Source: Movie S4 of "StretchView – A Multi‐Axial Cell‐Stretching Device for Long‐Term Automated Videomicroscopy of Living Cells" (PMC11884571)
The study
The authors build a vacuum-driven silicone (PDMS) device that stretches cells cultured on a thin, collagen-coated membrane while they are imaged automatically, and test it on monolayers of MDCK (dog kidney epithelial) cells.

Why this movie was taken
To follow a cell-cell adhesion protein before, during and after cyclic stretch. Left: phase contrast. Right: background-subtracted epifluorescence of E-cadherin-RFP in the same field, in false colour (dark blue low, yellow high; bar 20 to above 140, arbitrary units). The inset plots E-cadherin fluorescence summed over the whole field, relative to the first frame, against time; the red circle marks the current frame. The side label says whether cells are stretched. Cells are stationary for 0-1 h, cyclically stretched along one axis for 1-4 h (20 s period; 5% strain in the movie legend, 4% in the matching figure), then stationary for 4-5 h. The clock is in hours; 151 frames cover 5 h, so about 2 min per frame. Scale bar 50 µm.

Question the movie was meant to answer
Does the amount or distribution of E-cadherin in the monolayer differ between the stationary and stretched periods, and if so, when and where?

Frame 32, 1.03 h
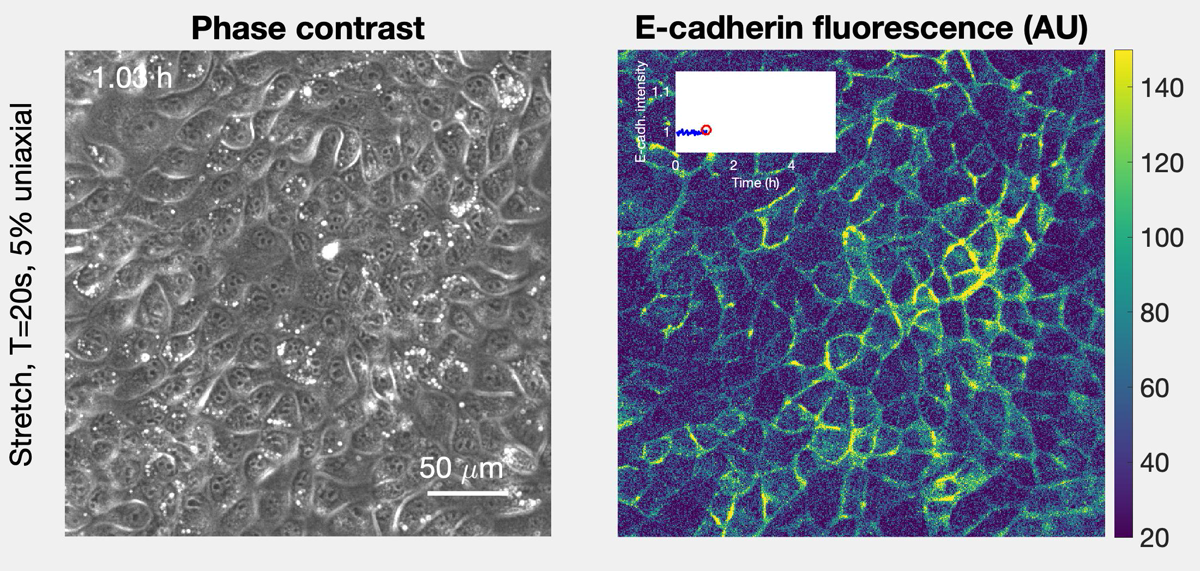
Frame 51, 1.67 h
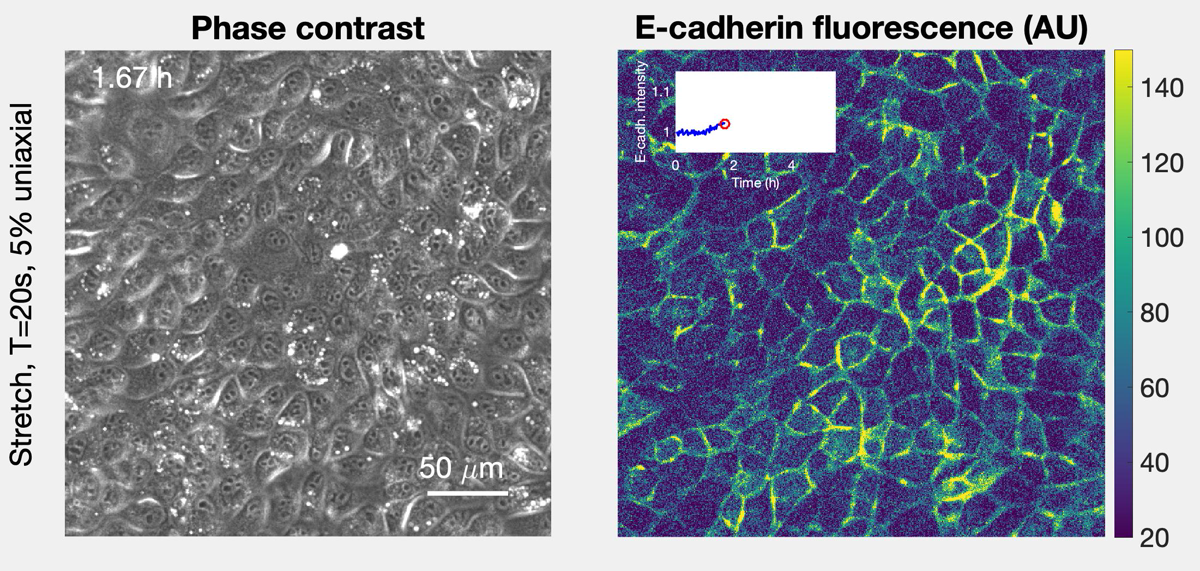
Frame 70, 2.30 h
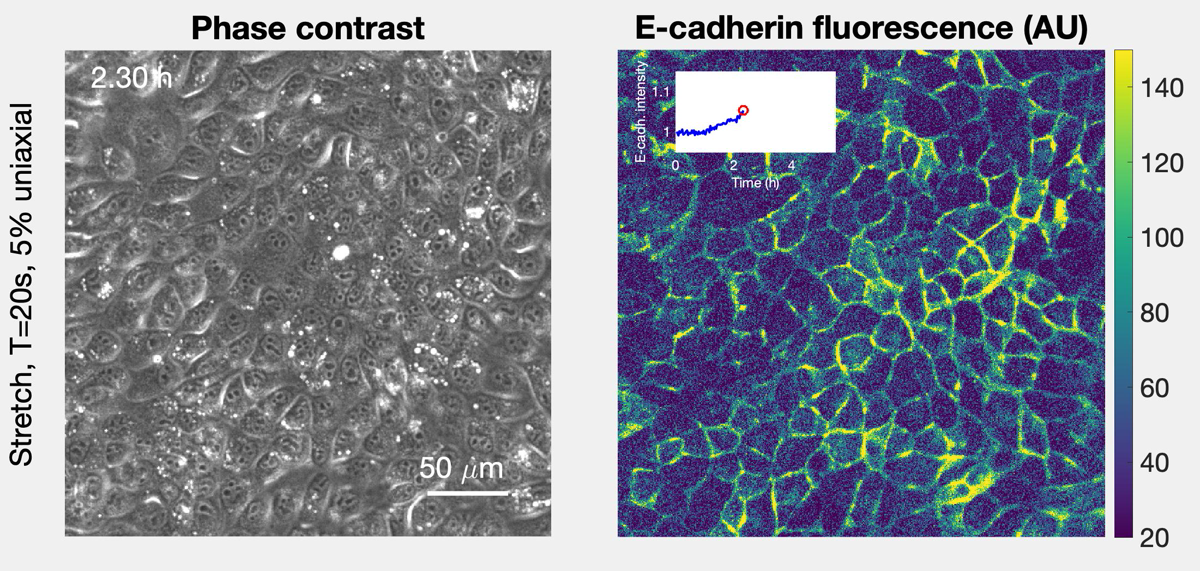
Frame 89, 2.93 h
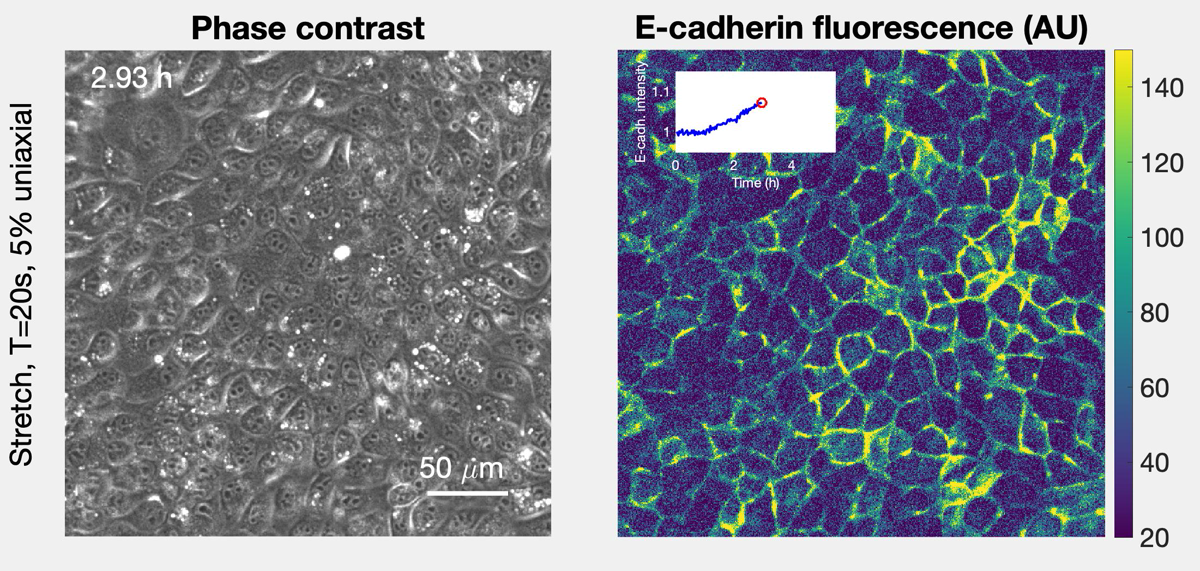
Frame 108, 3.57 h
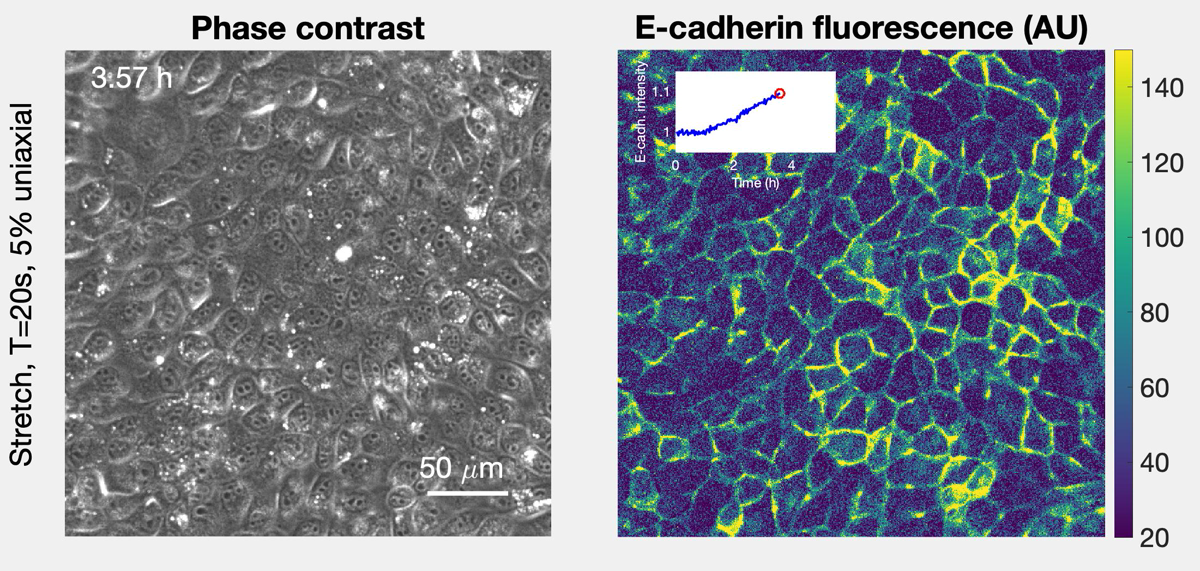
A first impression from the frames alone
E-cadherin gain behaves like a ratchet: it builds during cycling, nearly stops when cycling stops, and does not relax. Seen: the sum is flat for 1 h, climbs at about 0.04 per hour with pauses to about 1.11 by 3.9 h, then holds at 1.10-1.11 for an hour. The plateau begins within minutes of the stop, and no decay follows. Inference: the cells may integrate the number of cycles, with load gating net accumulation and slow turnover preserving the result. New synthesis with slowly maturing RFP would probably overrun the stop, so slower removal is weakly favoured. The wavering from 3.9 h means coincidental saturation is not excluded.

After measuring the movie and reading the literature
E-cadherin rise holds for an hour after stretching
In one stretched sheet of kidney cells the adhesion-protein signal rose by about 10% and then held steady for the hour after stretching stopped. The authors report this themselves, and because the rise levelled off slightly before the stop, the movie does not show that stopping caused the plateau.

The test the ratchet needs, stopping at different times in replicate sheets, cannot be run on these movies: 1 of 1 recording has a stop, at one time. The part that can be tested, whether the bend coincides with the stop, came out against it.

The pattern itself is real. Whole-field E-cadherin signal is flat for an hour, rises about a tenth during three hours of cyclic stretch, then holds: +0.036 per hour under stretch against +0.004 afterwards, interval -0.002 to +0.010. My own sum from the false-colour panel follows the published trace (correlation 0.965).

It is also already published. Section 2.4.2 says the signal stabilised at its peak with no further increase, and Figure 6D plots this curve.

The bend falls before the stop in 4 of 4 measures: about 3.8 h for the total and 3.35-3.65 h for junction-focused measures, with intervals excluding 4.0 h. A saturating curve fitted only to earlier data predicts the final level. Junction contrast is already rising in the unstretched first hour while interiors dim, and the never-stretched sheet does the same under a flat total. A flat total therefore does not mean that E-cadherin is not redistributing, and some sharpening in the stretched movie is probably ordinary settling. Cell speed in the companion analysis was likewise changing before the stop.

On the other side, stretch probably does add something: the total rises only once stretch begins, and junction gain is faster than before it. The radially stretched recording shows no plateau to 5 h in its inset or to 12 h in its wider, clipped view. But S2 and S5 are one recording, differing in strain mode, starting state and rate, and without a stop. That keeps gating by the stop alive, at about 30%.

The lack of decay is informative but brief. One hour disfavours relaxation with a half-time of a few hours, not slower loss. Cycle counting cannot be separated from elapsed time. Slower removal has no support here; directly pulled MDCK junctions turn E-cadherin over faster with slightly less of it, and constantly stretched MDCK sheets showed little E-cadherin change.

The published quantity is a rolling-disk-subtracted field sum without a junction mask, so it can respond to focus. Texture gives no sign of improving focus, but there is no membrane-RFP control. After the stop, regions moved in different directions, so the plateau is an average.

Verdict: observation confirmed and in the paper; cause of the plateau undetermined, ratchet or memory unproven.

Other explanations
1. The stop gates the plateau, about 30%. For: slope falls from about 0.03 to 0.004/h across the stop; S2/S5 keep rising while stretch continues. Against: bend before the stop in 4 of 4 measures. S2/S5 differ in strain mode, starting state and rate of gain, so they are an imperfect control. Cycle counting within this: about 5%, inseparable from elapsed time.
2. Focus or rolling-disk background effect as main cause, about 15%. The published sum is taken after a 100 px rolling-disk subtraction, so focus can alter it. Against: fine/coarse texture ratio falls rather than rises; phase sharpness falls only slightly. No membrane-RFP control.
3. Bleaching balancing continued accumulation after the stop, about 5%. S3's total shows no bleaching trend, but a balance of gain and bleaching is not excluded.
4. Display clipping: about 2% of pixels in S4; cannot flatten the authors' inset. It does limit the S2/S5 pixel measures, whose late junction slopes fall (S5 ridge excess 1.07 to 0.30 per h, p95 0.34 to 0.08 per h) as clipped pixels increase.
5. Slower removal favoured over new synthesis (the reader's inference): no measurement here supports it. Little overrun after the stop says little if the rise had already levelled, and RFP maturation time was not established.

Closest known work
Nearest: PMC11884571 (source, opened) reports and plots rise, stop and hold. Left as new: only the ratchet/turnover reading, which is unproven, and my measurement that the bend precedes the stop and that junction contrast rises while the total is flat.
PMC8630312 (opened, passages): MDCK E-cadherin-RFP under constant uniaxial stretch; myosin IIA moves to the cortex but 'little or no changes in the distribution of E-cadherin-RFP'. Same cells and reporter type, static load, different outcome.
PMC4457789 (opened, passages): pulling single MDCK junctions speeds E-cadherin turnover with a slight (5%) fall in concentration; speaks against assuming load slows removal, but load is local and short.
PMC5356630 (title and opening only): 20% cyclic stretch of mouse lung epithelium; junction protein relocation and degradation in an injury model.

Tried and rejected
Nearest-RGB colour inversion had large residuals; replaced by luminance inversion. A gate fixed at 1.03 and 4.0 h fits worse than a free bend or logistic. Tiles share no common behaviour after the stop. Focus sharpening not supported by texture ratio. The claim that S4's pre-stretch junction rise exceeds the unstretched control fails: for ridge excess and p95 it lies within S3's range of 1 h slopes (0.073 vs S3 max 0.113; 0.031 vs 0.032); only skeleton intensity exceeds it (0.024 vs 0.016). Movie S1 and one segmentation movie hold no E-cadherin data; the last segmentation/tracking movie was not opened (limit reached). Searches found no direct precedent for persistence after cyclic stretch, weak evidence given title/abstract matching.

